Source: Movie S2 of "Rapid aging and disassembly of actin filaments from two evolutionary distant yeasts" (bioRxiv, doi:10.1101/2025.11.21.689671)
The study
The authors purify actin from fission yeast (Schizosaccharomyces pombe, SpAct1) and budding yeast, and compare the assembly kinetics of single filaments with those of rabbit muscle actin, using microfluidics and TIRF microscopy.

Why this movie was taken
It belongs to the experiments on filaments in buffer containing inorganic phosphate, which can occupy the nucleotide pocket of actin subunits (ADP-Pi state). There are no cells: recombinant SpAct1 filaments are grown from spectrin-actin seeds stuck to the chamber surface, so the pointed end is anchored, the barbed end is free, and flow aligns the filaments. White signal is ATP-ATTO488, a fluorescent nucleotide carried by a small fraction of subunits. The label at top right gives the solution flowed in: first 1 µM SpAct1 (with 0.5 µM ATP-ATTO488) in P25, meaning buffer with 25 mM phosphate, for the last moments of growth; then P25 alone, without actin or dye. Single panel, cropped field. Clock in min:s, 00:00 to 04:36, 70 frames (about 4 s apart). Scale bar 10 µm.

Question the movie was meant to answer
How does the length of SpAct1 filaments change over time when the solution is switched to phosphate buffer without actin?

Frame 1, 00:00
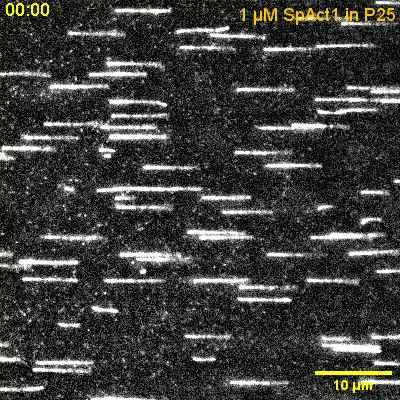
Each line is a single SpAct1 filament, a two-stranded polymer held by its pointed end on a spectrin-actin seed, with its barbed end free in the flow. Subunits join that end carrying ATP, hydrolyse it to ADP-Pi within the filament, then release phosphate more slowly. In muscle actin, ADP-Pi subunits leave the barbed end more slowly than ADP subunits, and added phosphate can refill the pocket of ADP subunits. Removing monomers while keeping 25 mM phosphate stops addition, so any length change at the barbed end will report subunit loss, and so how well phosphate holds this yeast filament together.

For now the clock reads 00:00 and actin is still supplied, so the barbed ends are presumably elongating, though one frame cannot show it. Most filaments measure about 7 µm, roughly 2,700 subunits at 2.7 nm each, and this uniformity fits synchronous growth from seeds. The few much shorter ones may have started late, paused or broken; the longest line may be two filaments end to end. All lie parallel to the flow, and many fade and blur toward their right ends, probably the free barbed ends fluctuating out of the shallow TIRF field, which would put the anchored pointed ends on the left.

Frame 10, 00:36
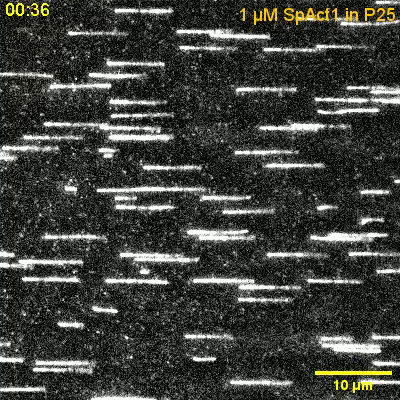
The filaments are still elongating because SpAct1 is still being supplied, and subunits add at their barbed ends faster than they leave. Over 36 s the downstream tips of many filaments creep outward by roughly 0.2-0.5 µm while their upstream ends stay put. This supports the earlier placement of the anchored pointed ends on the left and the free barbed ends on the right.

That advance is a net gain of roughly 75-185 subunits per filament, typically about 3 per second, though tip flicker makes single measurements rough. Behind the tip, new subunits are probably hydrolysing their ATP, with dissolved phosphate keeping much of the older filament in ADP-Pi, if SpAct1 binds phosphate as muscle actin does.

Not every end grows: a few filaments, including some of the short ones, keep the same length, so their barbed ends may be paused, blocked or stuck to the surface. This growth is the baseline for the coming switch.

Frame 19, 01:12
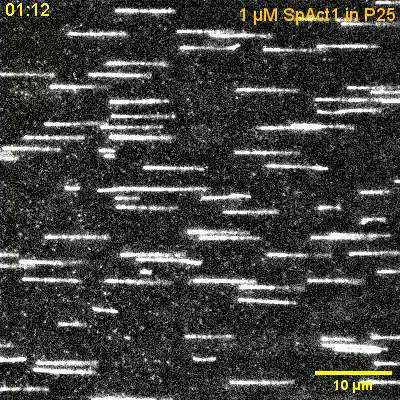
The SpAct1 filaments go on elongating from their free barbed ends at about the same pace, since monomer is still supplied in 25 mM phosphate. Many downstream tips advance another 0.2-0.5 µm over 36 s while their anchored ends hold position, again a net gain of about 3 subunits per second. With monomer steadily renewed by the flow, addition probably continues to exceed loss by a constant margin. The margin is small for 1 µM actin: in the authors' Movie S1, made with half as much SpAct1 and no phosphate listed, filaments gain about 4 subunits per second. In this buffer, therefore, addition may be slower or loss faster.

Several short filaments gain 0.3-0.5 µm, as much as long ones. This is expected when subunits join only at the end, so growth rate does not depend on length; these short filaments probably started late or broke earlier. A few other short filaments and one long one do not change, so their barbed ends are probably blocked or stuck to the surface.

Some tips fade or bend briefly, which fits free ends moving in and out of the TIRF field rather than losing subunits.

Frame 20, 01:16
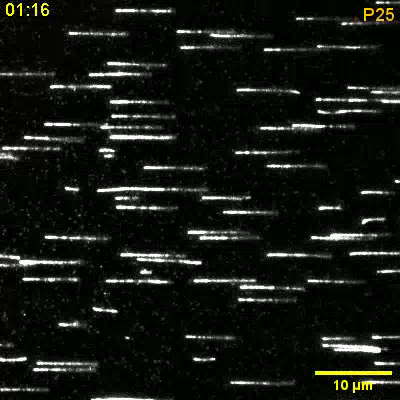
The SpAct1 filaments have just lost their monomer supply, so addition at the barbed ends should stop and any further change in length will come from subunit loss. The label now reads P25, and the haze between filaments falls sharply as free ATP-ATTO488 washes out, confirming that the new solution has reached this field. The filaments stay labelled, as expected if nucleotide is held inside the polymer and exchanges very slowly there.

No filament shortens measurably in these 4 s: anchored pointed ends stay put, and tips shift by no more than their usual flicker. Even a loss of 10 subunits per second would remove only about 0.1 µm, so this cannot yet show that phosphate stabilises the filament. The newest barbed-end subunits are probably still ATP or ADP-Pi as well. The dimmer downstream halves stand out against the darker background, but they still reach the former tips, which fits free ends lying higher in the TIRF field rather than depolymerising.

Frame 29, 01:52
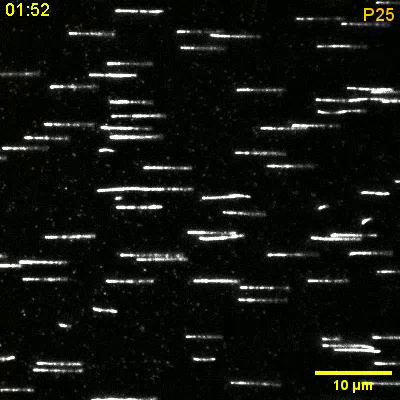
The SpAct1 filaments are now depolymerising from their free barbed ends, because subunits keep leaving and none are available to replace them. Most lose about 1.6-1.95 µm in 36 s while their anchored pointed ends stay put. After only about 4-8 s the tips are already retreating at their full pace of about 20 subunits per second, and they keep it, as expected for loss one subunit at a time rather than severing.

Short filaments lose about as much as long ones, and some of about 2 µm or less vanish. One long filament disappears abruptly late in the interval, so it probably detached or broke near its seed. A few filaments keep their length. Most of these had not grown before the switch either, so their barbed ends were probably blocked or stuck already; another grew normally and then stops without shrinking.

Muscle ADP-actin loses about 6 subunits per second and ADP-Pi actin under 1; muscle filaments freshly grown from ATP-actin start near 1.5 per second and speed up over minutes as phosphate leaves, while 25 mM phosphate slows ADP filaments at once (PMC3181223). SpAct1 shows neither a slow start nor slowing, although the first 0.9 µm or so lost was built within about the last 100 s, if growth held its pace. A long-lived, slowly dissociating ADP-Pi state is therefore unlikely here: phosphate may bind poorly, or ADP-Pi subunits may also leave quickly. Separating these needs a phosphate-free comparison.

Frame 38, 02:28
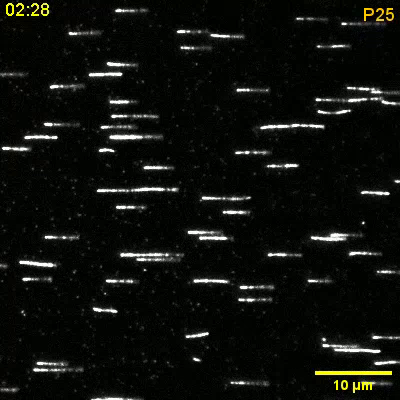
The SpAct1 filaments keep depolymerising from their barbed ends, and the loss shows no sign of slowing. Most lose another 1.7-2.1 µm in 36 s, about 20 subunits per second, while their anchored pointed ends stay fixed. Several short ones shrink to a speck or vanish, as expected when each filament loses subunits only from its end.

About 1,300-1,400 subunits per filament are now gone. If earlier growth ran at the pace seen here, the ends now exposed were assembled several minutes before the switch. Loss at the same rate from these older segments suggests little change in nucleotide state along the filament, but cannot tell ADP from ADP-Pi.

Under ten filaments keep their length throughout, so their ends remain blocked or stuck. Other stops are short: one long filament holds still for about 16 s more, then loses about 0.9 µm at near the usual rate, and at least two others pause for a similar time and resume. A short filament that neither grew before the switch nor shrank just after it also starts to shrink at the usual rate. Blocks are therefore often reversible, and the same block can prevent both growth and loss, which points to the filament's end or its contact with the surface rather than to its phosphate content.

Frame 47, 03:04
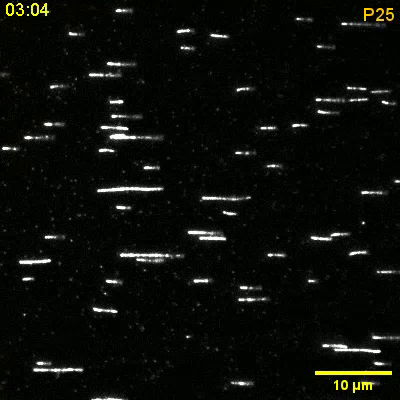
The SpAct1 filaments keep losing subunits from their barbed ends at an almost unchanged rate: most active ones shorten by another 1.9-2.1 µm in 36 s, still about 20 subunits per second, while their pointed ends stay fixed. Typical filaments are down to about 2 µm, or 800 subunits, so the loss now reaches segments built well before the switch. With no speeding up or slowing down, subunits of different ages seem to leave alike, as expected if nucleotide state is nearly uniform along the polymer. Even this long exposure to 25 mM phosphate has not slowed them.

One long line separates into two pieces that each shrink by about 2 µm from the downstream end. They are two separately anchored filaments lying end to end, not a severed one.

More filaments now stall. Several that had been shrinking normally stop abruptly at about 4-5 µm. Some hold to the end of the interval, but at least two, at about 4.7 and 5.5 µm, start shrinking again at the usual rate after some 30 s. Surface sticking or light-induced damage to subunits could block their ends for a time; neither suggests phosphate protection, which should slow all filaments continuously rather than stop some of them.

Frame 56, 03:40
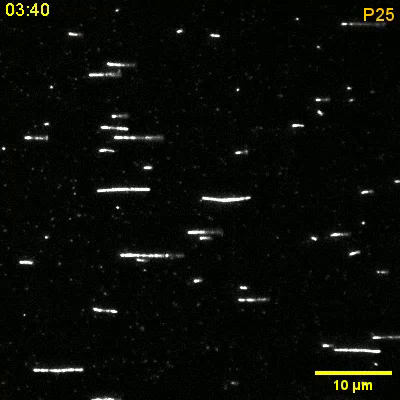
The SpAct1 filaments are finishing their disassembly. Barbed ends that are still active lose another 1.7-2.3 µm in 36 s, about 18-23 subunits per second, with no sign of slowing. Since typical filaments were only about 2 µm long, most are now a speck at the anchored pointed end or gone. The last segments, the oldest actin in each filament, come off as fast as newer ones, so nearly 2.5 minutes in phosphate buffer has not protected them.

The remaining long filaments are mostly the dozen or so that have stalled, so they no longer represent the population. Stalled does not mean stabilised: one filament of about 4 µm, which had held its length for more than a minute and a half, now loses about 2 µm at the usual rate.

The stalls may have more than one cause. One filament of 6-7 µm, which did not grow before the switch either, bows sideways between two fixed ends, so its downstream end is probably stuck to the surface. Others keep dim, blurred downstream parts, as if still free in the flow; their tips may instead be blocked by subunit pairs crosslinked by light, which are thought to leave slowly in fluorescent muscle actin (PMC5505869).

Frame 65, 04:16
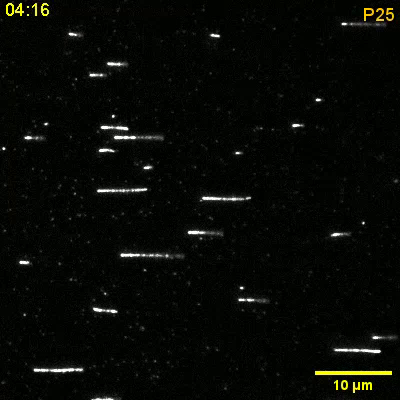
The actively depolymerising SpAct1 filaments have almost all run out, leaving mainly filaments whose barbed ends are stalled. One that still had about 2.5 µm loses about 1.7-1.9 µm, again close to 20 subunits per second, and several shorter remnants shrink to specks or disappear. Disassembly in phosphate buffer thus keeps its pace down to the last subunits near the seed.

Stalls start and end abruptly, and can last more than a minute. Two filaments of about 4 and 4.4 µm, both stalled since about 02:30, start shrinking again: one after another 20 s, losing roughly 1 µm in the last 16 s, the other after about 8 s, losing about 1.3 µm in 28 s. A 7 µm filament does the reverse, losing about 0.4 µm in the first 8-12 s before stopping. Since all shrink at about the usual rate when active, a local block at the tip that forms and releases explains this better than a generally slower, ADP-Pi-stabilised filament.

The bowed filament straightens and bows again with both ends fixed, supporting a downstream end stuck to the surface.

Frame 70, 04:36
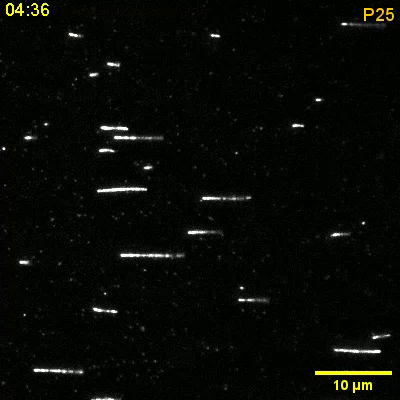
Only a handful of SpAct1 filaments are still depolymerising, and they do so at the same rate as before. Four remnants of about 3 µm each lose 1.0-1.4 µm in 20 s, close to 20 subunits per second or a little more. At least three of them lasted this long only because they had been stalled for most of the previous two minutes: after release they shrink as fast as filaments that never stopped, so the long pause in phosphate buffer has not slowed their ends.

The other roughly twenty filaments and remnants keep their length. They range from about 1 to nearly 9 µm, so blocking can strike at any stage of disassembly, as expected if the block forms at random at the tip, probably through surface sticking or light damage. Two long ones keep bowing between fixed ends, which fits stuck tips.

Over 200 s in phosphate buffer, active barbed ends thus go from full length to the seed at a nearly constant 20 subunits per second or so. Phosphate at 25 mM does not stop SpAct1 from shrinking quickly. Whether it slows loss at all, and whether it occupies the nucleotide pocket, needs the phosphate-free comparison; the survivors are stalled filaments, not evidence of protection.

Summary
Each SpAct1 filament is a polar polymer, anchored by its pointed end on a spectrin-actin seed, that gains or loses subunits mainly at its free barbed end. From 00:00 to 01:12, with 1 µM monomer supplied, addition exceeded loss: typical filaments grew by about 0.6 µm to nearly 8 µm, a net gain of roughly 3 subunits per second. At 01:16 the solution became P25 alone and free fluorescent nucleotide washed out. With no monomer to add, barbed ends reached full shrinking speed within about 8 s and then shrank steadily while anchored ends stayed put. Typical filaments were near 4-4.5 µm at 02:28, and by 03:40 most were specks or gone. Active ends lost about 20 subunits per second, regardless of filament length or how far shrinkage had gone. This fits loss one subunit at a time rather than severing. At least a dozen filaments paused, from about 12 s to more than a minute and a half, and resumed at the usual rate. About twenty filaments or remnants persisted at 04:36, nearly all stalled; some bowed between two fixed ends, probably stuck to the surface.

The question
After the switch, SpAct1 filaments shorten promptly from the barbed end at a nearly constant 0.05 µm per second or slightly more, about 20 subunits per second, until most disappear. The movie answers this clearly: growth appears at 00:00-01:12, the switch at 01:16, and steady loss at 01:52, 02:28, 03:04 and 03:40. Late frames mostly show stalled filaments and should not be averaged into the rate. The movie only partly addresses phosphate's effect. Muscle ADP-actin filaments lose about 6 subunits per second and slow at once in 25 mM phosphate (PMC3181223), so SpAct1 behaves very differently from phosphate-stabilised muscle actin. But without a phosphate-free comparison one cannot tell whether phosphate slows SpAct1 at all, or whether it binds the nucleotide pocket.

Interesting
1. Barbed ends stall abruptly at many lengths, often after shrinking normally, and many resume at full rate. New stalls became more frequent per active filament, from about 0.2 per minute soon after the switch to about 0.5 per minute after 03:04. In the authors' 20-minute growth movie (Movie S1), few filaments stop for long. Light-induced subunit pairs, buried while a filament grows and exposed as it shrinks, would fit both facts; surface sticking fits the bowed filaments and those that never grew. The stalls and releases are clear; their causes are uncertain. Test by varying illumination, passivation and labelled fraction.

2. There is no slow start. Muscle filaments freshly grown from ATP-actin begin near 1.5 subunits per second and speed up over minutes as phosphate leaves (PMC3181223); SpAct1 ends lose their newest and oldest segments alike. Either SpAct1 keeps little ADP-Pi even in 25 mM phosphate, or its ADP-Pi and ADP subunits leave at similar rates. I am confident of the steadiness, not of its cause. Test with filaments aged for different times, with and without phosphate, at faster frame rates just after the switch.

3. Loss without monomer is about six times faster than net growth at 1 µM, and that growth is itself slow: in Movie S1, with 0.5 µM SpAct1 and no phosphate listed, filaments gain about 4 subunits per second. Phosphate buffer may slow addition or hasten loss at growing ends, though the two movies also differ in the amount of labelled nucleotide. The contrast is solid; the explanation is open. Test by measuring growth across monomer concentrations in both buffers, including with unlabelled nucleotide.

